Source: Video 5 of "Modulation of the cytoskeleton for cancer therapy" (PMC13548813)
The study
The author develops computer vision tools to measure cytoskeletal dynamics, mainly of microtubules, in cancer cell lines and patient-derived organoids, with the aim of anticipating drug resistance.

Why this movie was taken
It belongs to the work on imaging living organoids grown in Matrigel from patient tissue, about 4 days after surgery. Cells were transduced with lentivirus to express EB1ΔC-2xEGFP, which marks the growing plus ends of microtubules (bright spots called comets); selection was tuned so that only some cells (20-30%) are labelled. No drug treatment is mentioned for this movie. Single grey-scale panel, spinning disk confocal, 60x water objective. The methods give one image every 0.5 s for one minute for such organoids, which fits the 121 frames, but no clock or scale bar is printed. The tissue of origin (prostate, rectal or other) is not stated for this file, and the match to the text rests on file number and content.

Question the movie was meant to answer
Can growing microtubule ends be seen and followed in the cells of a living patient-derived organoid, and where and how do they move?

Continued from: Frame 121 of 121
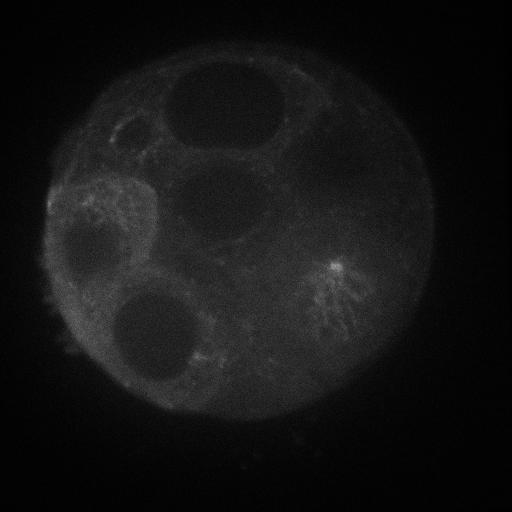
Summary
In this organoid, microtubules grow from or around stable sites, and EB1ΔC shows where their plus ends are adding tubulin. Known EB1 behaviour explains the flicker: it binds fresh lattice and leaves as the lattice ages. Across the minute (times assume 0.5 s per frame), cells and nuclei barely moved while comet texture changed within a second or two. A brilliant focus held its place from 0 to 60 s, though its peak dimmed by about a third, more than the surrounding cytoplasm, so it probably drifted slightly in depth. Its basket alternated between beads, fans and bowed rays, and throughout the minute this texture moved away from the focus. A probable centrosome stayed at one nuclear edge, intermittently gaining streaks. In the brighter cell, the patch beside the nucleus went from curled tracks (about 7 s) to dots around small dark gaps (31 to 35 s), then to grain with short streaks, while ends ran along the nuclear edge (10 to 17 s) and from the patch to that edge (24 to 30 s). Ends repeatedly lit one curved path around a small dark compartment. The brighter cells' surface probably blebbed throughout: two projections present at the start sank back within about 15 s; a bulge rose at about 17 s and had flattened by about 39 s; a larger one rose near 25 to 29 s and shrank after about 47 s; smaller ones appeared from about 40 s.

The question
Mostly yes. Growing ends can be seen in this living organoid around the focus, along the brighter cell's nucleus, around the small dark compartment, along cell borders and beside the neighbour's probable centrosome. Around the focus they move outward: the basket's texture advances in every part of the movie, and of the spots there that can be tracked for 3 s or more and clearly move, about four in five go outward. The pace, about 1.5 pixels per second, would carry an end from focus to far edge in about 40 s. With no scale bar this is only roughly 0.2 µm per second, assuming the neighbour's nucleus is 10 to 12 µm wide; prostate cancer cell lines carrying the same reporter gave 16 to 25 µm per minute, about 0.3 to 0.4 µm per second (PMC13552209). Elsewhere, single ends were followed along the brighter cell's nuclear edge (frames 20 to 34), from its patch to that edge (48 to 60), along a cell boundary (52 to 60) and away from the neighbour's probable centrosome (73 to 87). Limits remain: most tracks last only seconds, some spots stay put (at the central oval's lower rim and the basket's far edge), and focus shifts (frame 70), overlap and possible lattice binding blur the paths.

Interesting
First, the basket has one focus, no visible second pole and no clear dark nucleus beside it. Ends grow outward from it on all sides, but most reach far only within the basket, where spots linger at the far edge. It could be half a tilted spindle, a monopolar spindle or an interphase array over a nucleus. I am unsure; a DNA dye and z-stacks over tens of minutes would decide.

Second, the brighter cell's patch shows no single lasting focus in this plane, unlike its neighbour's compact spot, and encloses small dark gaps. Microtubules might arise at the Golgi or weave around organelles, though a centrosome could lie out of plane. Confidence is low. Golgi and pericentrin markers, with regrowth after cold or nocodazole washout, would test this.

Third, protrusions rise within about one to a few seconds on the outer side of the brighter cells and sink over ten to thirty seconds, with no comet seen entering them. Fast expansion and slower retraction make pressure-driven blebbing moderately likely, perhaps reflecting weak cortex, motility or stress from transduction or light. Actin and membrane markers, myosin inhibition, a viability dye and lower light dose would separate these.

